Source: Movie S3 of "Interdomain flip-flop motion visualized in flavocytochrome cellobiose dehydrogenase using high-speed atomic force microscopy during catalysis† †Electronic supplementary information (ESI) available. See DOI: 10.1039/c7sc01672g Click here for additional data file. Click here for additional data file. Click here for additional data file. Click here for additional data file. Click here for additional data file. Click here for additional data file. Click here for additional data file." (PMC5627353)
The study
The authors use high-speed AFM to look at single molecules of a two-domain enzyme, cellobiose dehydrogenase from the fungus Phanerochaete chrysosporium (PcCDH), in buffer. A dehydrogenase (DH) domain carrying FAD is joined by a long flexible linker to a cytochrome (CYT) domain that binds heme. Deglycosylated enzyme with FAD but no heme was attached to a heme-modified flat gold surface through the empty heme pocket of the CYT domain. No cells are present.

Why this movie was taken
It is one of a series at different concentrations of the substrate cellobiose (0, 50, 100, 150 and 200 µM, and after removal by buffer exchange). This one is at 100 µM, as printed in the first frame. Single panel, 300 × 180 nm, axes in nm. There is no fluorescence; the colour scale encodes height (brighter is presumably higher). Frames are 300 ms apart; the printed clock runs from 0 to 73.5 s. Stated playback is 4.52x.

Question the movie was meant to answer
Do the anchored enzyme molecules change shape or position over time at this cellobiose concentration, and if so, how much?

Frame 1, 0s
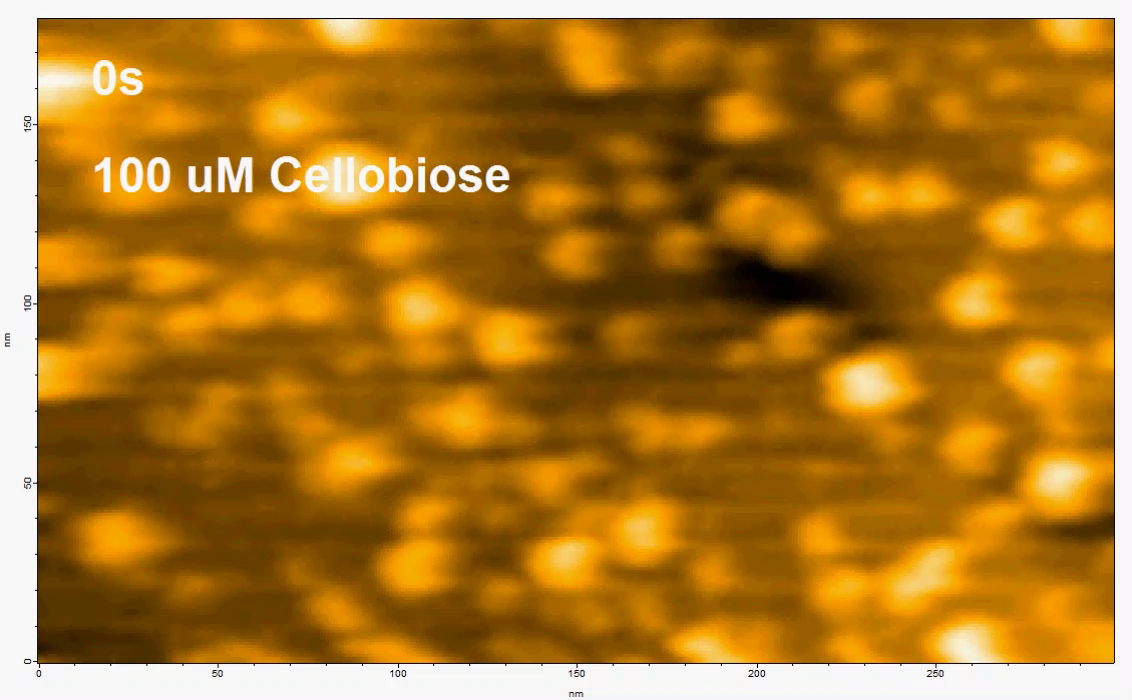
PcCDH is a fungal redox enzyme that helps break down plant cell walls. Its DH domain oxidises cellobiose and reduces FAD. The electrons then normally pass one at a time to the CYT heme and on to partners such as lytic polysaccharide monooxygenases. The flexible linker matters because, from other work, CYT must dock close to DH to receive an electron and swing away to deliver it.

Here surface-bound heme fills the empty CYT pocket, so CYT should be the anchored foot and DH the part free to move on its tether. The experiment asks whether 100 µM cellobiose makes DH swing or reorient, perhaps as FAD cycles and electrons reach heme and possibly gold.

At 0 s the enzymes form a crowded but mostly resolved layer of separate particles, roughly 10–20 nm across, wider than the protein itself partly because of tip broadening. Their unequal heights suggest varied orientations or domain arrangements, though small aggregates could explain the tallest. Some particles sit as touching pairs, about 15 nm apart beside the deep pit, which is probably a defect in the gold; these could be extended two-domain molecules but are as likely neighbouring enzymes. Substrate is already present, so this is not a resting baseline, and one frame cannot show mobility.

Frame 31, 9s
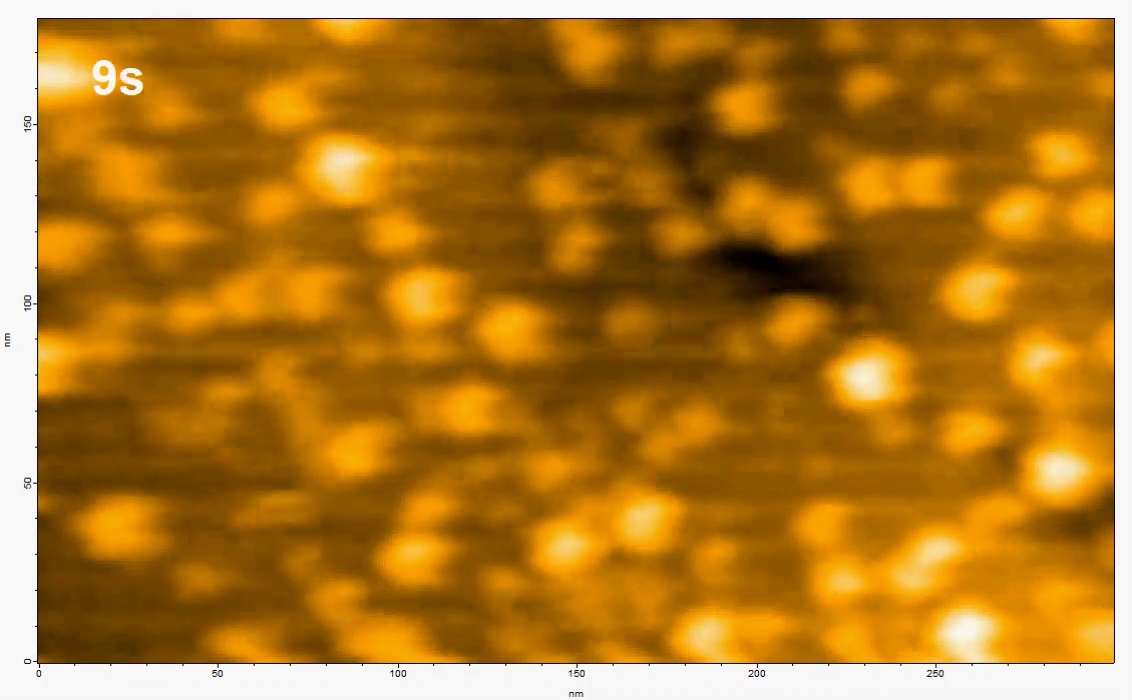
Most enzymes stay anchored over these 9 s. Almost every tall particle keeps its place among its neighbours, and the whole field, pit included, slides together by about 2–3 nm, which is instrument drift rather than enzyme movement. Heme held in the CYT pocket probably provides this grip, though non-specific adsorption to gold could do the same. The touching pair beside the pit also keeps roughly its spacing, so it gives no sign of domains opening or closing.

The mobility is in the lower, fainter molecules. One small particle on the left side thins to a short streak by 3 s and is compact again by 4.5 s, while a diffuse group below it keeps changing outline without leaving. At 9 s a low molecule appears on a patch that had been as flat as bare gold, to the right of an isolated tall enzyme in the lower left. It is either a new arrival or a molecule that had been moving too fast to trace.

Streaks mean height changed between scan lines, faster than one 300 ms frame. DH swinging on its linker above fixed CYT would fit, but so would a loosely held enzyme nudged by the tip. Cellobiose cannot be credited without the 0 µM movie.

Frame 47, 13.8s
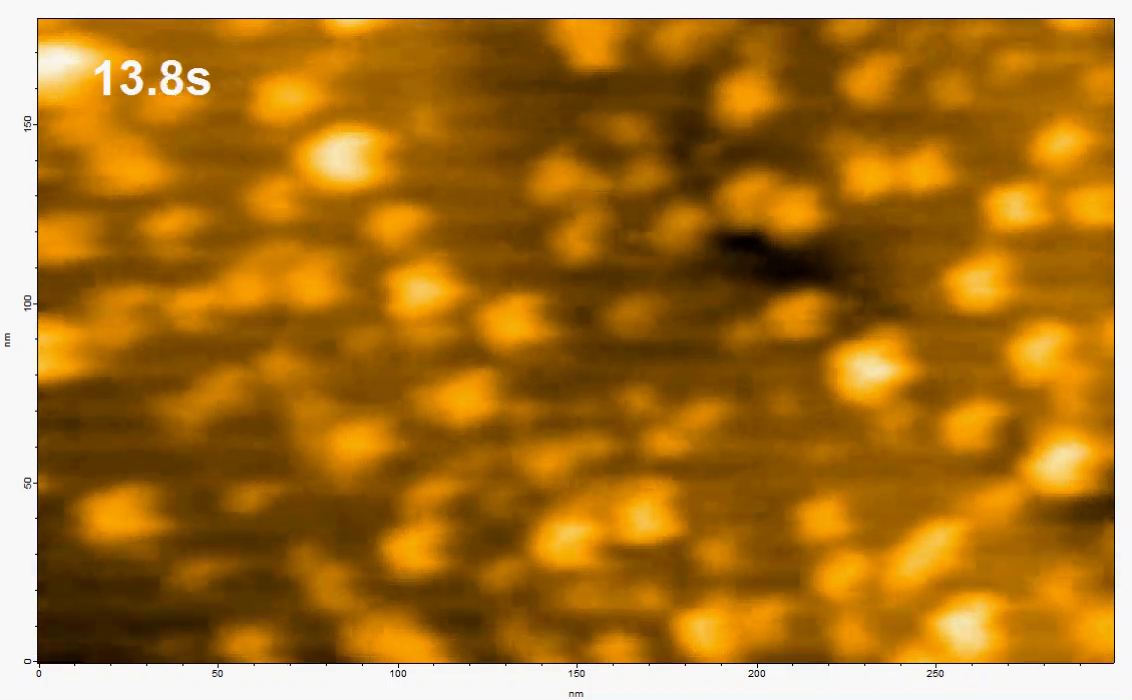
Most of the enzyme layer still holds its anchorage, drifting together by another 2–3 nm, while one low molecule leaves and comes back. The faint, streaked particle on the bare patch to the right of the stable tall enzyme in the lower left persists until about 10.5 s, is missing from 11.1 to 13.2 s, and returns at 13.5 s as a compact spot within several nanometres of its former place. While it is missing, the site is as flat as the surface around it. A tethered DH domain sweeping too fast to trace could explain the return, but its CYT foot should still stand above the gold, so a weakly adsorbed enzyme leaving and landing again is at least as likely.

A taller particle on the lower right streaks at 11.4 s and is compact again in the same place by 12.3 s, which suggests a brief movement or tip nudge without loss of its anchor. Next to it, a two-lobed, rod-like particle mostly looks continuous, with a gap resolved only now and then. Its lobes keep about 10 nm between them whenever they can be told apart, so there is no sign that its domains approach.

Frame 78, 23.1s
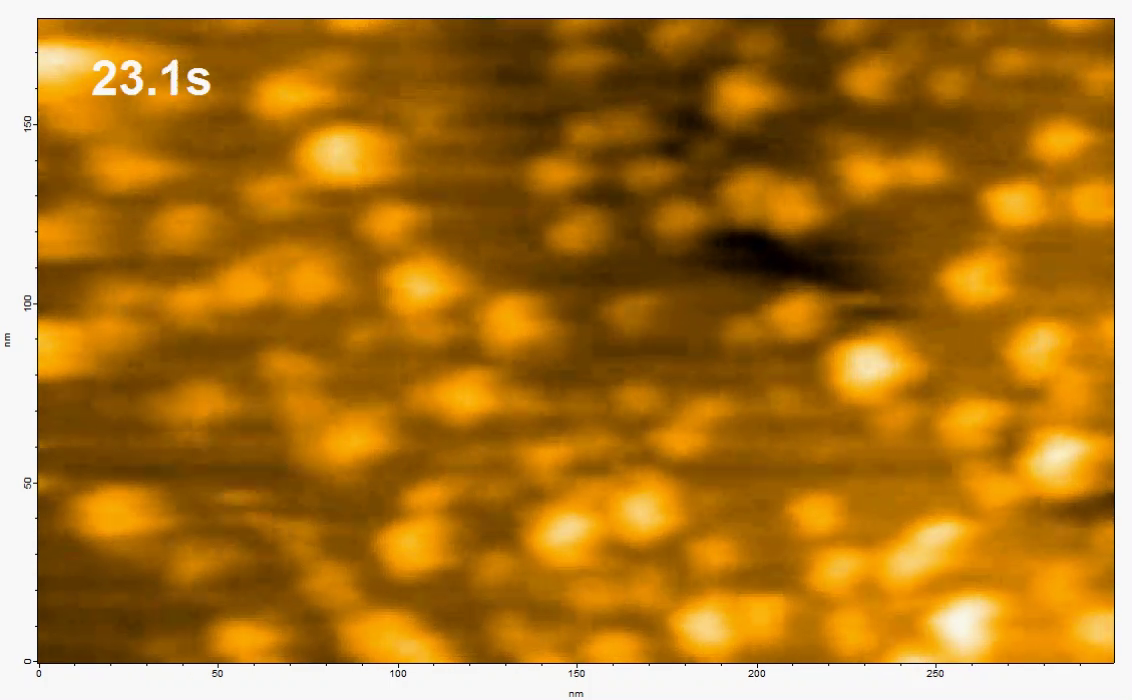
The tall enzymes mostly stay anchored, with only about 1 nm of shared drift, while low molecules keep moving close to fixed spots. The flickering molecule to the right of the stable tall enzyme in the lower left makes two visits of about 1 and 2 s, ending near 14.4 s and 19.2 s, and then leaves only thin streaks, including one at 23.1 s. Each visit lands within a few nanometres of the last, so something favours this site. Between visits nothing stands there, although a fixed CYT foot should remain visible. I therefore slightly favour a sticky site that captures and releases a loosely held enzyme, with a fast, tethered molecule still possible.

The low molecule above and to the right of that tall enzyme behaves differently. It broadens, breaks into fragments at 16.8 and 21.6 s, and is compact at 23.1 s without travelling, and its site is never empty. Fragmenting and re-forming in place fits a mobile domain on a fixed foot, but tip forces could drive it.

The gap in the rod-like particle comes and goes with its lobes about 11 nm apart, so the lobes are not approaching. A taller particle near the upper edge is an exception to the anchorage: it shifts by roughly 5 nm around 18 s and is lower by 22.5 s.

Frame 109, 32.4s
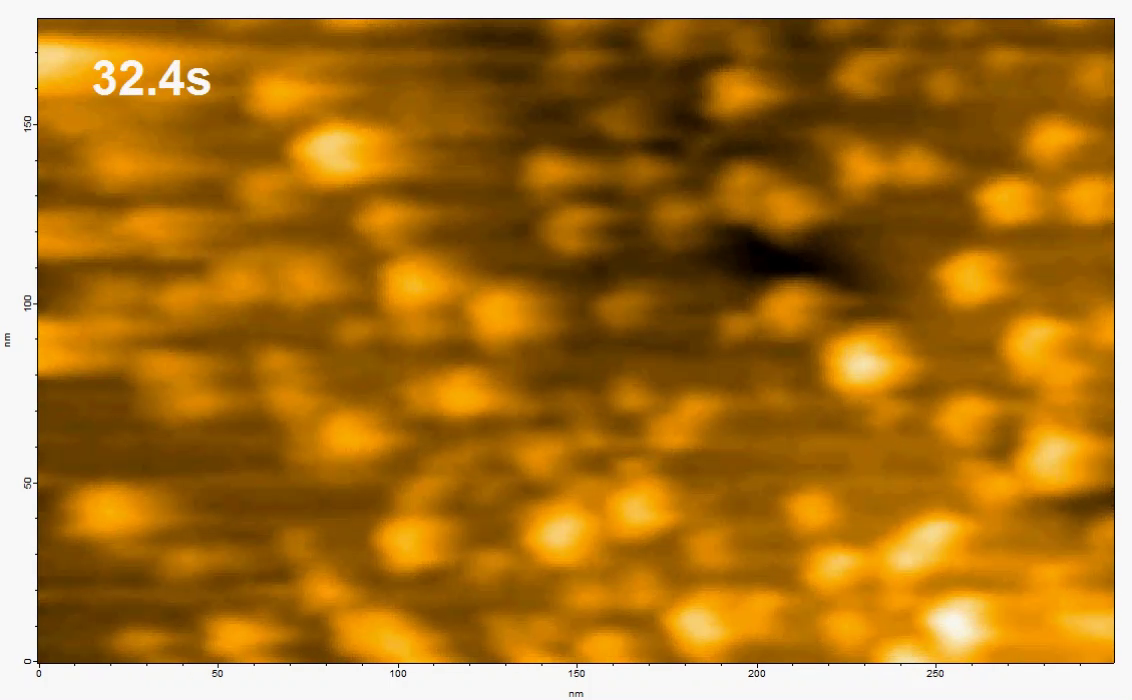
The most informative molecule this time is the low one above and to the right of the stable tall enzyme in the lower left. It stays at one site but changes shape reversibly. It stretches sideways toward a neighbour at 24.6 s, is compact at 26.1 s, breaks into streaks that extend below it by 29.4 s, and is compact again at 30.9 s. At 32.4 s it shows an upper and a lower lobe roughly 10–12 nm apart. Reaching in different directions and returning is what a DH domain on a flexible linker above a fixed CYT foot would do, although a second mobile molecule or the tip could produce the same shapes.

A low molecule further up, near the left edge, has been a fairly steady spot since about 9 s and becomes restless from about 25 s. It fragments at 27.6 and 29.4 s, then is a broad smear. Particles along that edge also trail more along the scan from about this time, so part of the smearing may be a tip effect.

The site of the flickering molecule is empty apart from one thin streak at 26.1 s. The faint, steady spot below it is a separate enzyme, present since 0 s. The tall enzymes keep their places, so mobility is still confined to a minority, and this movie alone cannot tie it to cellobiose.

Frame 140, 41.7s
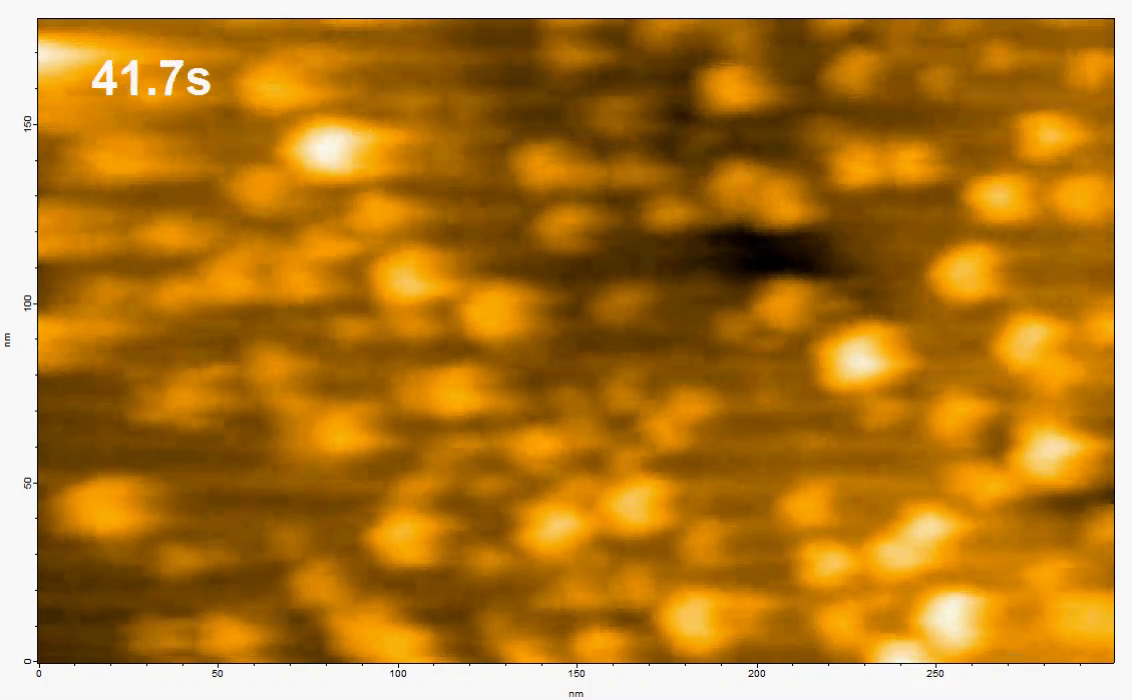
The mobile low molecule above and to the right of the stable tall enzyme now shows which part is likely to be its foot. The upper of its two lobes shrinks to a thin streak at 33.9 s, about 9 nm above the compact lower lobe, and is gone by 35.4 s apart from brief flashes, while the lower site stays occupied. That site is faint at 35.4 s, ragged at 37.2 s, compact at 38.7 s, and by 41.7 s broad and ragged, reaching toward the neighbour on its right. A DH domain leaving one resting position and returning to fast motion around fixed CYT fits this, though a second, loosely held enzyme leaving the upper spot would look the same.

The molecule further up on the left now streaks almost continually. The flickering molecule's old site gets only brief streaks, at 38.1 s and around 40 s. A second site of the same kind shows itself on a bare patch below the tallest enzyme near the pit. A low molecule occupies it from 38.4 to about 40.8 s and then vanishes. In the lower centre, a low lobe beside a tall enzyme, intermittent before, stays almost continuously from about 33 to 42 s. Mobility is therefore not limited to the left side. Tall enzymes, including the two-lobed one, hold their places apart from about 2 nm of shared drift.

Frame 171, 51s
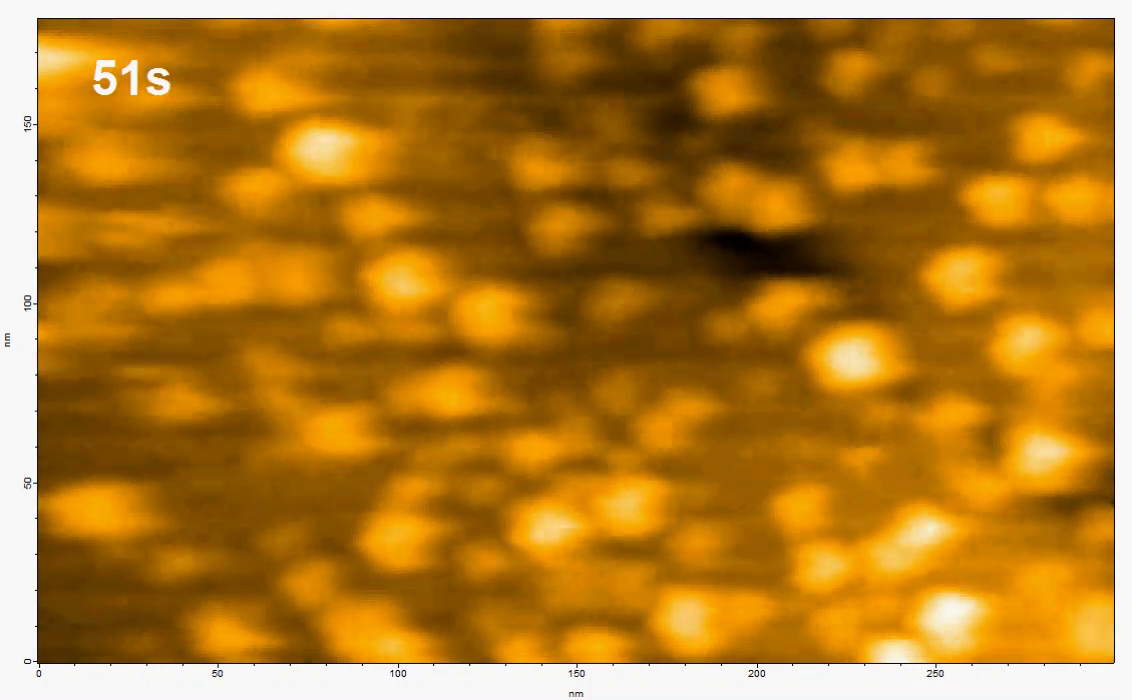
The mobile low molecule above and to the right of the stable tall enzyme keeps cycling between rest and motion at one site. It goes from ragged at 41.7 s to more compact at 43.2 s, breaks up at 44.7 s, and is mostly compact from 46.2 s. At 51 s a thin streak appears roughly 10–12 nm above and to the left of its compact body, near the upper position vacated by 35.4 s. Brief return visits to that area favour a DH domain swinging about fixed CYT over an enzyme that simply left, though a second loosely held enzyme remains possible.

Further up on the left, the restless molecule repeats the pattern: a spot at 41.7 s, faint at 43.2 s, broader at 44.7 s, streaks at 46.2 s, and thin streaks again at 51 s. It has spread little from its site, as tethering predicts, though tip forces could contribute.

The bare patch below the tallest enzyme near the pit is visited again, briefly at 43.8 and 45.0–45.3 s, then for about 2 s from 48.9 to 51 s. Between visits nothing is detectable there, so whole enzymes binding and leaving fit this site better than a domain moving on a visible foot. Tall enzymes only share 1–2 nm of drift, and most of the layer remains still under 100 µM cellobiose.

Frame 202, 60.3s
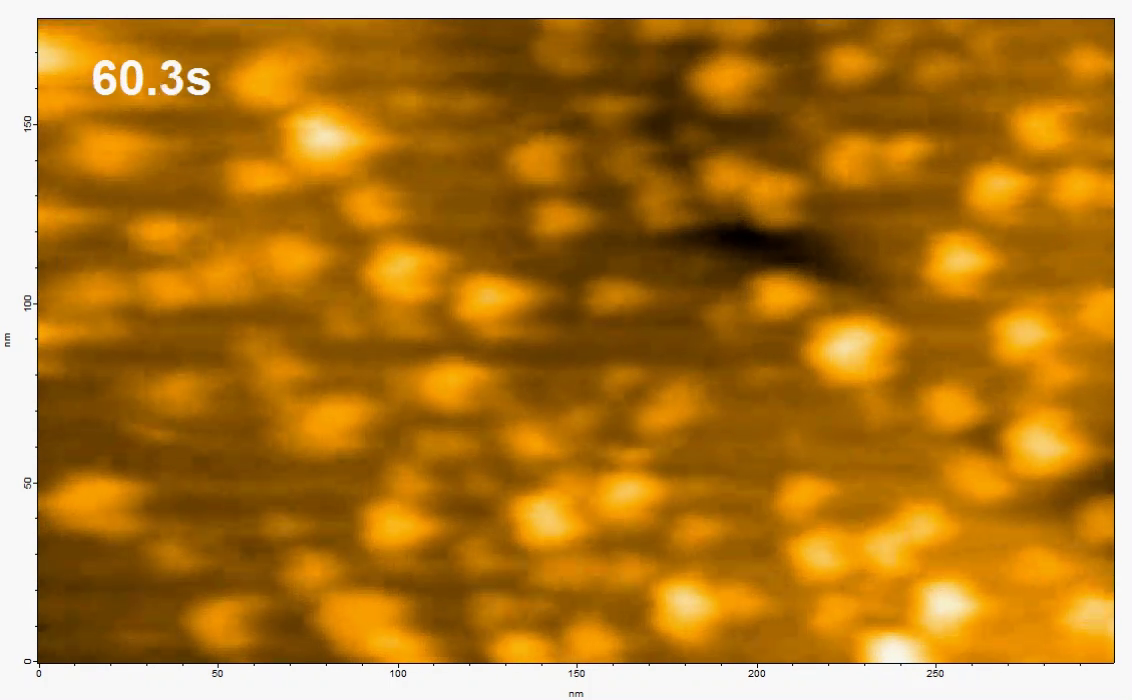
A tall particle changes lastingly for the first time in the rod-like pair. Its upper-right lobe flares into a bright streak at 51.6 s, then from 52.2 s stands roughly 40% lower above its surroundings and does not recover by 60.3 s, while the lower-left lobe keeps its height and the spacing stays near 11 nm. Part of a stacked object may have come off, perhaps pulled by the tip, or a domain may have folded down to a lower pose. The streak shows the change was abrupt, and the unchanged spacing gives no sign of the two lobes moving apart.

The mobile low molecule above and to the right of the stable tall enzyme in the lower left is still exploring the area around a fixed site. It is ragged or broad through much of 52.5–57.3 s, more compact at 58.8 s, and dim and broad at 60.3 s, when a thin streak lies about 13 nm below and to the left of its body. At 51 s the streak lay above and to the left. Brief visits on opposite sides of one site fit DH swinging about a CYT foot, although a loosely held neighbour or the tip could still produce them.

Further up on the left, the streaking molecule stays smeared through about 54 s, then forms a compact spot at 60.3 s. Other tall enzymes share only about 3 nm of drift.

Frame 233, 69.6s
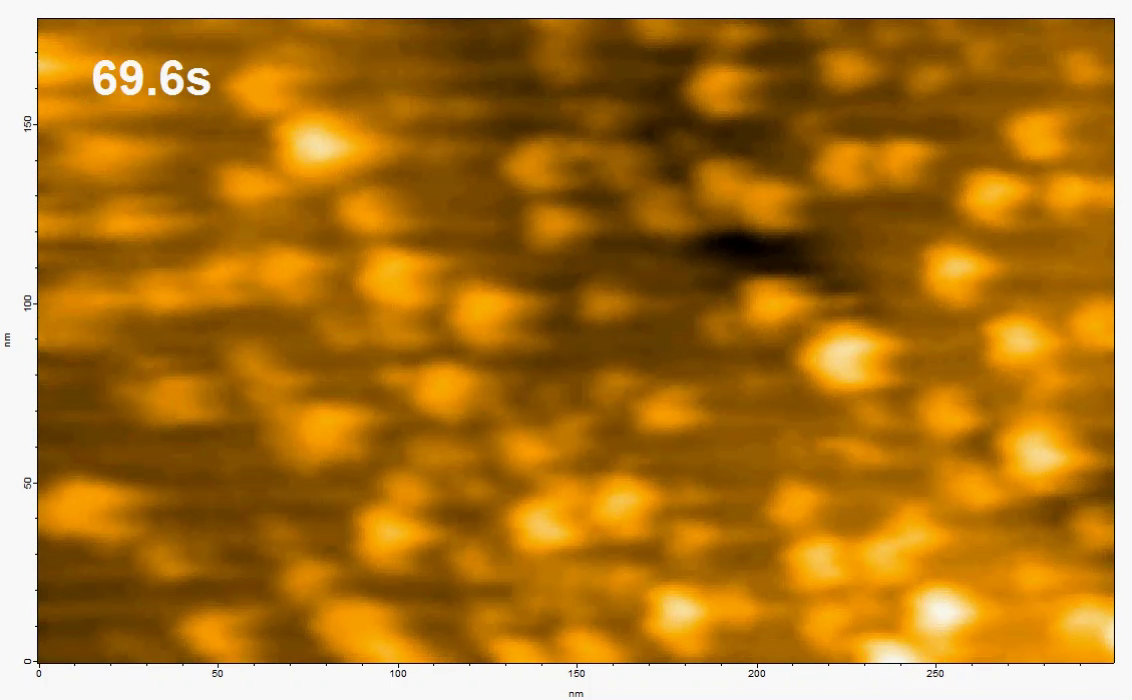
The low molecule further up on the left remains the most active enzyme, switching between rest and fast motion within a second or two. It is compact at 60.3 s, breaks into streaks at 61.8–63.3 s, smears at 64.8 s, is reduced to thin streaks at 66.6 s, settles as a compact spot at 68.1 s, and is stretched sideways again at 69.6 s. Its new resting spot lies roughly 10 nm left of the one at 60.3 s, measured against its stable neighbours. Two nearby resting positions with fast motion between them fit DH swinging about fixed CYT, although a loosely held enzyme hopping between surface sites remains possible.

The mobile molecule above and to the right of the stable tall enzyme keeps a compact body, but from about 61 s something repeatedly occupies the area on its upper side, most variably after 65 s. The moving part may now spend more of its time there, as a DH domain favouring one side of its foot would.

The bare patch below the tallest enzyme near the pit is visited at 61.5, 65.4 and 69.6 s, each time too briefly to last into a second frame. Tall enzymes share only 2–3 nm of drift, and the rod-like particle's upper lobe stays low without a clear change in lobe spacing.

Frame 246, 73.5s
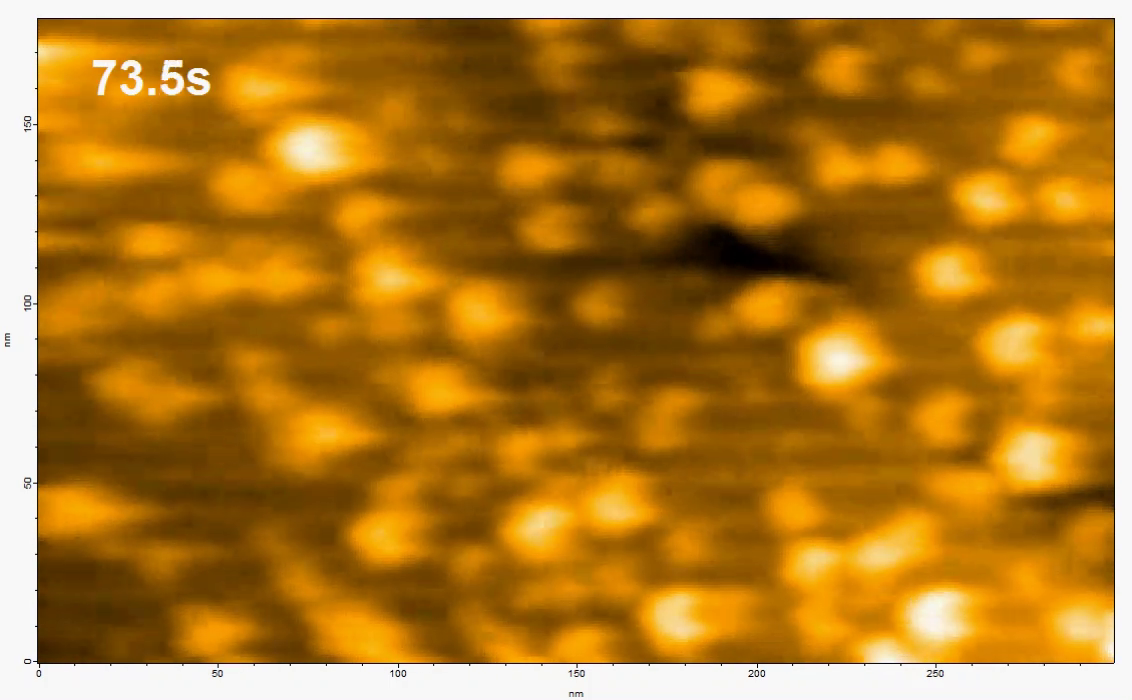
The low molecule above and to the right of the stable tall enzyme keeps reshaping and ends in an extended pose. It turns broad and ragged at 70.2 s, throws streaks above its body at 71.4 s, is compact at 72.3 s, fragments toward the upper left at 72.9 s, and ends as an elongated body with two ends roughly 12 nm apart, much like its two-lobed state at 32.4 s. The lower-right end stays occupied, as expected if CYT is the foot and DH samples positions around it, though a second loose enzyme could add the extension.

Further up on the left, the other mobile molecule rests as a spot from 70.2 to 71.4 s, thins to a streak at 72.3 s, and settles by 73.5 s about 9 nm to the right relative to its neighbours. That is essentially its 60.3 s position. Reusing two resting places fits tethered switching better than random hopping, but two sticky surface sites would also be reused.

Tall enzymes keep their places, and the rod-like particle's upper lobe stays low. At 100 µM cellobiose, some molecules move intermittently by roughly 10 nm; whether substrate drives this needs the other concentrations.

